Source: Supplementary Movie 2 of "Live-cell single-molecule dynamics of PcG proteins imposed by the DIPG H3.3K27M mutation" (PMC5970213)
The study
The authors label a small number of HaloTag fusion proteins with a fluorescent dye and track single molecules in living cells, to measure how Polycomb group proteins bind chromatin and search for their target sites, and what the histone mutation H3.3K27M does to this.

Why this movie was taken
It is one of the movies used to validate the tracking system. The cells are wild-type mouse embryonic stem cells expressing HaloTag fused only to a nuclear localization sequence (HaloTag-NLS). A sparse subset is labelled with the dye JF549 (shown in green), so that separate spots are meant to represent single labelled molecules. Illumination is a highly inclined thin beam (HILO), through a 100x objective onto an EMCCD camera. Single panel, 200 frames, 30 ms exposure. The printed clock appears to count milliseconds but display them as minutes:seconds with the hours dropped, so the last label, 39:30, most likely means 5970 ms (30 ms per frame, about 6 s in all). Scale bar 2 µm.

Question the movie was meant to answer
How do individual HaloTag-NLS molecules behave from frame to frame?

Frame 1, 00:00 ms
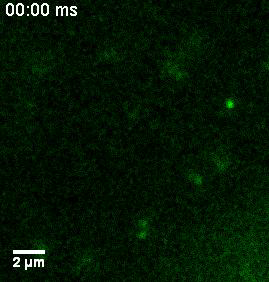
Mouse embryonic stem cells here express HaloTag carrying only a nuclear localization sequence. Such proteins are normally carried through nuclear pores by importins and released inside by RanGTP. HaloTag-NLS has no chromatin-binding domain, so it should mostly wander through the nucleoplasm, colliding with chromatin without staying. That makes it the freely diffusing reference against which Polycomb proteins, which pause on chromatin, can be judged. JF549 marks only a few copies, and the movie asks how far each one moves between 30 ms exposures.

In this first exposure, a handful of labelled molecules are scattered over the field, and they differ in sharpness. One is a compact, bright spot roughly 0.6 µm across, so it probably stayed in focus and moved little during the exposure. Several others are dim patches about a micrometre wide, as expected if the protein travelled that far while the camera was open; at a few µm²/s, it would cover over half a micrometre in 30 ms. Defocus could also spread them, and the close pair near the lower centre may be two molecules or one caught at two positions. The nuclear edge is not visible, and the haze at the lower right is probably out-of-focus fluorescence. One frame cannot separate binding from slow motion; persistence will.

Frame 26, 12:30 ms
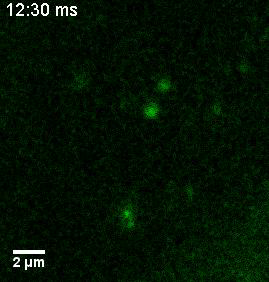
Over these 750 ms, most labelled HaloTag-NLS molecules behave as unanchored proteins, but three signals linger, each seen in almost every exposure. Around them, spots appear and vanish: a compact one near the lower centre peaks at 630 ms, and by 750 ms a different, double-lobed patch lies about 3 µm away. Free diffusion through the thin focal slab would do this; bleaching or blinking could also end a spot. At about 5 µm²/s, a molecule would typically travel nearly 4 µm sideways in 750 ms and leave focus, so the lingering signals are slowed or held.

The compact spot right of centre is present throughout, usually stepping about 0.2 µm but sometimes 0.7–0.8 µm, and wanders over roughly 1.6 µm. If it is one molecule, it moves at under about 1 µm²/s, too freely for rigid chromatin attachment; crowding or repeated weak contacts might slow it. A dimmer spot in the upper right keeps within about 0.6 µm from 120 ms on, with steps near 0.1 µm, so it is more nearly held.

The broad central patch stays within about 0.75 µm from 420 ms on. It carries more than twice the light of a typical sharp spot, so defocus and perhaps a second labelled molecule, rather than fast motion, explain its width.

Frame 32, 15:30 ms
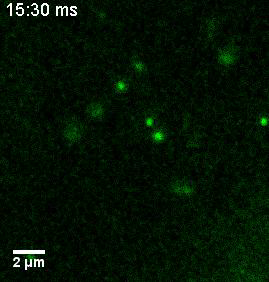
The three lingering HaloTag-NLS signals loosen or disappear over these 180 ms, now followed at every exposure. The upper-right one is last seen at 810 ms after about 0.7 s near its site. Release or bleaching could end it.

The central one moves about 0.05–0.3 µm per step until 840 ms while sharpening, which supports defocus as one cause of its earlier width. It then dims and elongates, and a compact spot lies about 0.5 µm away at 900 ms. By 930 ms two compact spots lie nearby, so its identity is uncertain.

The signal right of centre, dim at 750 ms, is compact again at 810–840 ms and stays within roughly 0.4 µm before broadening at 930 ms, about 0.9 s after it was first seen. One slowed molecule, perhaps crowded or making repeated weak contacts, seems likely, although a neighbour could have replaced it. In mouse embryonic stem cells, Halo-3xNLS contacts chromatin for only about 1 s (PMC5446243), which such a stay would fit.

Free diffusion continues beside them: a lower-left patch, if one molecule, shifts about 0.9 then 1 µm before vanishing by 840 ms. Visible spots rise from about four at 840 ms to ten, probably as molecules diffuse into the focal slab; bleaching cannot add spots, though blinking back on could.

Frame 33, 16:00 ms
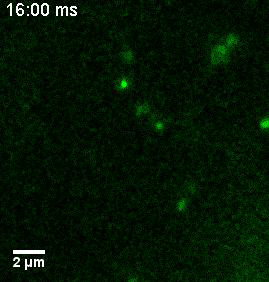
Over this single exposure, from 930 to 960 ms, unanchored HaloTag-NLS molecules largely redistribute, while two signals barely move. The central compact pair is replaced by a sharp spot and a dim patch. If these are the same two molecules, nearest-neighbour links give steps of about 0.6 and 0.9 µm, or roughly 3–7 µm²/s if taken as free diffusion, but swapped identities or new arrivals are possible. So a compact spot in one exposure is not evidence of binding. The two dim patches on the left disappear, probably by leaving the focal slab, though bleaching or blinking could also end them.

The signal that had lingered right of centre is barely detectable at its site, and a sharper spot lies about 1 µm away. It may have been released, or a newcomer may have arrived as it faded.

By contrast, the sharp upper-left spot and the one at the right edge shift only about 0.3 and 0.2 µm. Transient trapping or crowding could cause this, but so could chance, since a freely diffusing molecule sometimes takes a short step.

The upper-right patch becomes two-lobed, which could be two molecules or one moving while the camera was open.

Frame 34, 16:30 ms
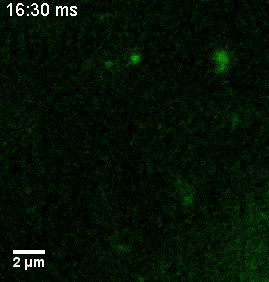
Unanchored HaloTag-NLS molecules turn over sharply in this exposure, including the two that had barely moved. The sharp upper-left spot is no longer at its site, and neither is the bright one at the right edge, so their earlier short steps fit brief slowing or chance better than stable chromatin binding. The central pair disappears too. At several µm²/s, a molecule typically shifts about half a micrometre along the optical axis in 30 ms, enough to leave the focal slab; the edge molecule could also have moved sideways out of view. So many losses at once make escape likelier than bleaching for most, though bleaching or blinking could explain any one.

The dim upper-left molecule probably shifted about 0.5 µm and came into focus. A faint new spot lies about 1.5 µm from the lost sharp one, too far for a confident link.

The upper-right signal persists, its main patch shifting about 0.4 µm. Its outer lobe is gone, while a new lobe lies below; whether this is one molecule or two remains unresolved.

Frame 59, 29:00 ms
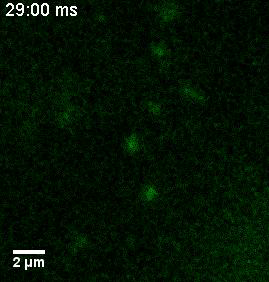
Freely diffusing HaloTag-NLS keeps turning over in the focal slab during these 750 ms, and no signal stays anchored. Both bright molecules in the upper half at 990 ms are gone from their sites by 1110 ms, and afterwards no signal holds a site for five exposures, unlike the three that lingered at the start. At about 5 µm²/s, a molecule would typically move 1.5 µm sideways and 1.1 µm axially in 120 ms, so this turnover is expected.

The current exposure probably catches that motion directly: right of centre, one molecule appears as a streak about 1.4 µm long, although two neighbouring molecules could look similar. A broader patch lay near it at 1620 ms, but the site was nearly empty in the next exposure, so these are more likely separate visits than one slowed molecule. A faint patch near the top at 1230 and 1380 ms was likewise absent between 1290 and 1350 ms.

Visible signals swing between about one and ten, with a spell of about nine or ten at 1170–1200 ms, a lull of five or fewer at 1380–1500 ms and about six now. Bleaching has not exhausted the labelled pool; new molecules probably diffused into focus.

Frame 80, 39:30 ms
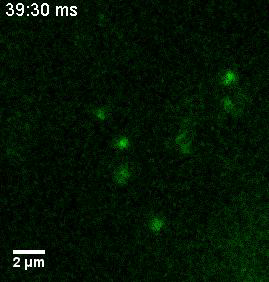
Unanchored HaloTag-NLS molecules keep exchanging through the focal slab over these 630 ms, with one brief halt. Below centre, a very compact, bright spot holds its site within about 0.05 µm at 2190 and 2220 ms, then is gone by 2250 ms. At 5 µm²/s a free molecule would stay that close only about 0.4% of the time over one exposure, so a momentary stop is likely, although over many molecules such a coincidence can occur.

Other apparent returns do not survive comparison with the exposures between them. Two central spots, at the start and now, lie only about 0.6 µm apart, but that site is mostly empty in between. The streak site right of centre is empty from 1770 to 1830 ms, holds a compact spot at 1860 ms, then loses it within one exposure, so separate visits explain it better than lingering. Below centre, signals about 0.4 µm apart at 2040 and 2160 ms are separated by an empty site at 2130 ms. In a crowded field, newcomers can mimic a slow molecule.

An elongated upper-right patch at 2160 ms could be motion during the exposure or two overlapping molecules. About eight signals are visible now, several sharp, so entry of labelled molecules into the slab still offsets losses.

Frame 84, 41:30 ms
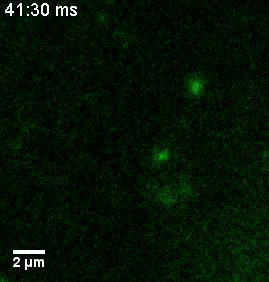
HaloTag-NLS keeps diffusing without lasting attachment, and one molecule can probably be followed through all five exposures of this 120 ms interval. From the sharp central spot, nearest-neighbour links give steps of about 1.2, 0.75, 0.8 and 0.5 µm, roughly 6 µm²/s if treated as free two-dimensional diffusion. The signal spreads and dims, splits into two lobes at 2460 ms, then sharpens again about 2.5 µm from where it began. Focus and motion during each exposure could explain this, so sharpness alone does not show binding. A neighbour might still have been substituted, especially at the two-lobed stage.

The sharp spots at left and below centre are lost from their sites in one exposure, probably through axial escape, though bleaching or blinking could end either. In the upper right, several signals lie too close together to link; the bright one now could be the 2460 ms patch after a 1.2 µm step.

About four signals remain of seven, a drop that small-number exchange could produce without depletion.

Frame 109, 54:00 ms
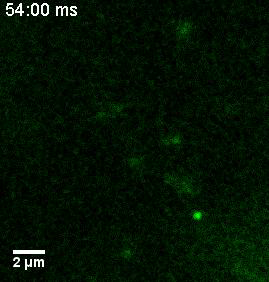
One HaloTag-NLS molecule, or a stuck dye, stops completely for about 0.3 s, the clearest exception so far to free diffusion. A very compact, bright spot below centre appears between 2490 and 2520 ms, holds its site within about 0.05 µm in eleven consecutive exposures, and is gone between 2820 and 2850 ms. Free diffusion cannot do this. Its brightness is nearly flat and switches on and off within single exposures, as expected of a single dye, while other molecules drift past it. Nonspecific contact with chromatin or another immobile structure could hold it. In mouse embryonic stem cells, Halo-3xNLS shows negligible stable binding and chromatin contacts of about 1 s (PMC5446243), so a brief stop is plausible.

Its end is ambiguous. A dim patch lies about 0.4 µm away at 2850 ms and a sharp spot about 0.6 µm away at 2880 ms, which would fit release, but neighbours were already touching it before, so bleaching beside a passer-by would look alike.

From 2970 ms a second signal, about 1.2 µm from that site, shifts by up to 0.9 µm until 3120 ms, then moves off in steps of about 0.5–0.7 µm; the compact spot now may be its last position. The rest keep exchanging: about ten signals at 3000 ms, two at 3120 ms and six now, so the dip was not lasting depletion by bleaching.

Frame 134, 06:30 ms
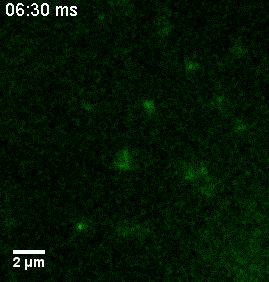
HaloTag-NLS returns to mostly free diffusion over these 750 ms, but two dim signals hold still. Near the bottom of the field, away from most other molecules, a faint compact spot stays within about 0.15 µm in seven consecutive exposures, from 3210 to 3390 ms, then vanishes in one. It is less than half as bright as a typical sharp spot, so stuck dye or a weakly lit, held protein are both possible. In the upper right, a dim, broad signal appears at 3900 ms and is present in all four exposures since, within about 0.4 µm.

The compact, bright molecule below centre is gone from its site by the next exposure, at 3270 ms, so its sharpness reflected good focus and little movement, not stable binding. Right of centre, signals at 3480 and 3600 ms lie only about 0.4 µm apart, but the site is empty at 3540 ms, so a return or a newcomer is likelier than one held molecule.

Motion during the exposure probably draws out the bright streak at 3750 ms, about 1.2 µm long. A dim upper-left streak at 3870 ms spans about 2 µm, more easily explained by two overlapping molecules. About ten mostly dim signals are visible now, against four or five at 3600 ms, so labelled protein still reaches the slab.

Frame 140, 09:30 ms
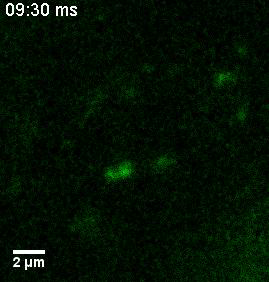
HaloTag-NLS keeps diffusing freely, and following every exposure for 180 ms suggests how molecules leave view. From 4020 to 4140 ms, one lower-centre signal can be linked through steps of about 0.4, 0.85, 0.9 and 0.6 µm, roughly 4 µm²/s if it is one molecule. It broadens and fades as it moves, which fits axial drift out of focus better than bleaching, which would end a single dye abruptly.

The dim upper-right signal that appeared at 3900 ms does neither: it stays in every exposure, within about 0.3 µm. It is broad, so whatever holds it probably lies slightly out of focus.

A central molecule probably sharpens by 4110 ms from a dim patch about 0.4 µm away. It then becomes a streak roughly 2 µm long and, now, two lobes about 1 µm apart. Fast motion or a second overlapping molecule could cause this; either way, its sharpness at 4110 ms did not mark lasting binding.

To its right, signals at 4110 and 4170 ms lie within about half a micrometre, yet the site is empty between them. A repeat visit or newcomer can therefore mimic a lingering molecule.

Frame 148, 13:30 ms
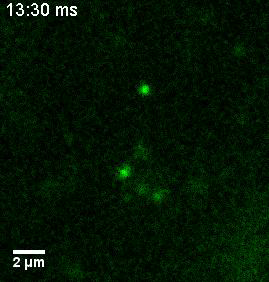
One HaloTag-NLS molecule, or a label stuck to something immobile, stays put while the others diffuse. The dim spot near the upper-right edge is present in every exposure over these 240 ms, within about 0.3 µm, so it has now held its site for roughly 510 ms since 3900 ms. Freely diffusing molecules would very rarely mimic that, and it outlasts the 0.3 s stop at 2520–2820 ms. Its breadth probably reflects a site slightly out of focus. Nonspecific chromatin contact or stuck free dye could explain it.

The central signal forms a ring-like cluster, a 2 µm chain, then diffuse patches, before a sharp spot appears among dimmer neighbours. Two or more overlapping molecules now seem likelier than one fast mover, although defocus can also spread a molecule into a ring. The sharp spots at 4290 and 4410 ms lie about 0.2 µm apart, but the changing signal between them does not support a held molecule.

The bright upper spot at 4410 ms may be a faint molecule from 4380 ms, about 0.7 µm away, that has diffused into focus.

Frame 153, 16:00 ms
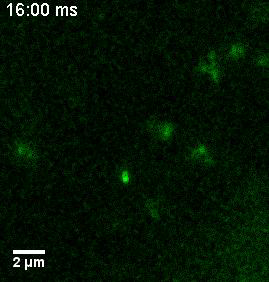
Two HaloTag-NLS signals linger over these 150 ms while the others turn over. The central one, likely a single molecule, is present in all six consecutive exposures, with steps of about 0.2–0.5 µm, often back and forth, and ends only about 0.4 µm from its start. A molecule at 5 µm²/s would typically travel 1.7 µm sideways and be likely to leave focus, so slowing or confinement is probable, perhaps in crowded nucleoplasm or through brief chromatin contacts. Its steps look too large for rigid chromatin attachment.

The dim upper-right spot again recurs at every exposure within about 0.3 µm, extending its stay to roughly 660 ms. In this last exposure it is suddenly about twice as bright, so another molecule probably overlaps it.

Elsewhere, free exchange continues: the bright upper spot is lost within one exposure, probably axially, while a right-hand signal can be linked through steps of about 1.2 and 0.5 µm. Several broad new signals appear in the upper right, consistent with molecules entering the slab.

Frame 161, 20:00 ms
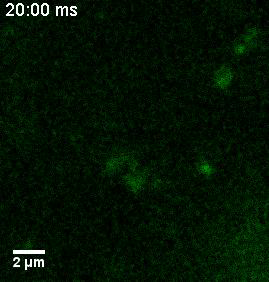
The lingering central HaloTag-NLS signal halts, then escapes through focus. It shifts about 0.4 µm by 4590 ms and lies within roughly 0.06 µm in three consecutive exposures to 4650 ms, which free diffusion at 5 µm²/s would produce at most about 0.3% of the time. It then moves about 0.5 and 0.2 µm, swells at 4710 ms and becomes ring-like at 4740 ms, and by 4770 ms only diffuse signals remain. Spreading with a ring fits axial drift out of focus better than bleaching. If it is one molecule, it lingered for twelve exposures, from 4410 to 4740 ms, alternating small excursions with a short stop, as brief nonspecific contacts in crowded chromatin might produce.

The dim upper-right spot nearly vanishes at 4590 ms, perhaps by blinking, but recurs within about 0.3 µm in every later exposure, extending its apparent stay to roughly 900 ms. This strengthens the case for an immobile molecule or stuck dye, whereas the neighbouring signals that overlapped it have moved or gone.

Just below it, another molecule is sharp at 4710 ms, then spreads and dims while shifting about 0.7 µm in 90 ms, perhaps moving out of focus. A broader central neighbour is lost by 4650 ms.

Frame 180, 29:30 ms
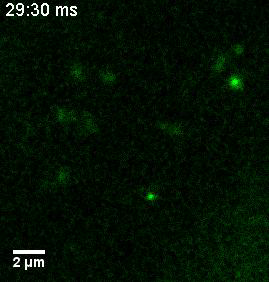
Three signals now linger while the other HaloTag-NLS molecules keep exchanging. Below centre, a bright spot appears at 4830 ms and is present in all fourteen exposures to 5220 ms. It jitters by about 0.3 µm per step but never leaves a zone under 1 µm across, and its displacement stops growing with time, which indicates confinement rather than slow free diffusion or rigid attachment. It is absent at 5250 ms and a spot is back in the zone from 5280 ms. Blinking, a short excursion or a replacement could each explain that gap. A crowded pocket or repeated weak chromatin contacts could confine it.

The dim upper-right spot recurs at its site within about 0.3 µm, extending its apparent stay to roughly 1.5 s.

The patch below it is present in every exposure. It sharpens by 5190 ms while creeping somewhat under 1 µm outward, roughly 0.1–0.5 µm²/s if diffusive. The dim neighbour's steadiness argues against whole-cell drift. It is often one and a half to two times as bright as a typical sharp spot, so it may carry more than one dye. Rigid chromatin attachment fits poorly; a slowed molecule, a larger complex or a dye-bearing vesicle is possible.

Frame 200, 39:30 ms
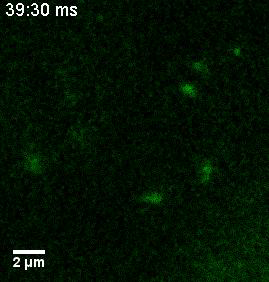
Most HaloTag-NLS molecules continue free exchange to the end of the movie, while the dim upper-right signal alone holds its place. It is present in every exposure of these 600 ms, within about 0.1 µm, extending its apparent stay to roughly 2.1 s. It has slowly narrowed to a sharp spot, yet its total light is unchanged at about a third of a typical sharp molecule, so defocus does not explain its dimness. This fits something attached to nearly immobile chromatin or another structure, but the weak signal makes stuck or partly quenched dye at least as likely as a fully lit HaloTag-NLS.

The other two lingering signals end differently. The bright upper-right patch is drawn into a streak over 1 µm long at 5400 ms, lies about 1.5 µm from its last site at 5430 ms, and is gone at 5460 ms. It was therefore probably released into fast motion, as expected of a temporarily slowed molecule rather than a slow aggregate or vesicle. A bright signal moving nearby from 5520 ms could be its return or a newcomer. The below-centre spot is lost within one exposure after 5430 ms, by escape or bleaching. The streak now at that site, about 1.3 µm long, is probably a moving newcomer.

About seven signals are visible now after a dim lull, so labelled protein still reaches the slab. Overall, HaloTag-NLS mostly diffuses freely, with a minority of stops or slow spells lasting a fraction of a second and one long exception.

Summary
HaloTag-NLS is normally imported into the nucleus but has no chromatin-binding domain, so it should wander through the nucleoplasm and touch chromatin only briefly. The movie mostly fits this. Over about 6 s, sparse JF549-labelled molecules kept entering and leaving the thin focal slab, usually lasting only one to a few exposures. A minority lingered. In the first 0.9 s, three signals stayed near their sites for about 0.45–0.9 s. From 930 to about 2500 ms nothing lingered beyond a momentary halt. A bright spot was then immobile from 2520 to 2820 ms, a dim one from 3210 to 3390 ms, and slowed or confined signals lasted from 4410 to 4740, 4830 to 5430 and about 4710 to 5430 ms. A dim upper-right spot held its site from 3900 ms to the end. Visible signals fluctuated between about one and twelve without net decline, so exchange with out-of-focus molecules seems to offset bleaching, although blinking could contribute.

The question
Partly answered. Most HaloTag-NLS molecules behave as unanchored proteins: hand-linked examples shift about 0.4–1.2 µm per 30 ms exposure (roughly 4–6 µm²/s), blur or streak, and soon leave focus. Pooled displacements of the non-lingering signals, corrected for chance pairs, suggest roughly 7–14 µm²/s, so easily followed molecules are probably the slower ones. About 14% of detections belong to signals that stay nearly in place for five or more exposures, against about 88% in the companion movie of chromatin-incorporated histone H2A. This is not a bound fraction: immobile molecules are counted repeatedly, fast ones escape detection, and blurring at long exposure is known to inflate apparent binding of Halo-3xNLS (PMC5809147). Brief stops agree with chromatin contacts of about 1 s reported for Halo-3xNLS in the same cell type (PMC5446243). The 2520–2820 ms spot switches on and off in single steps, as one dye should, but some lingering signals are over twice as bright as typical spots, so not every signal is proved to be one molecule.

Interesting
1. The dim upper-right spot keeps its site for 2.1 s and narrows to a sharp point, yet has only about a third of the light of a typical sharp molecule. I am confident it is nearly immobile, but it could be stuck or quenched dye rather than HaloTag-NLS on chromatin. Dye-treated cells lacking HaloTag, plus a labelled chromatin marker, would help distinguish these.

2. Some signals are slow or confined without being fixed. The one at 4830–5220 ms jitters within a zone under 1 µm across, and the bright upper-right patch creeps for over 0.6 s before shooting off as a streak at 5400 ms. Crowded nucleoplasm or repeated weak contacts could cause this. Confidence is moderate, because molecules may overlap. Sparser labelling, shorter stroboscopic exposures and mapping against chromatin density would test it.

3. No single frame shows a nuclear edge, but summing the movie does suggest one: about 70% of the transient signals fall in a region roughly 9 by 14 µm, with a waist separating the centre from the upper right. Two neighbouring nuclei would fit, with the scattered outer signals in other cells or awaiting import. This is a guess; a nuclear-envelope marker would settle it.

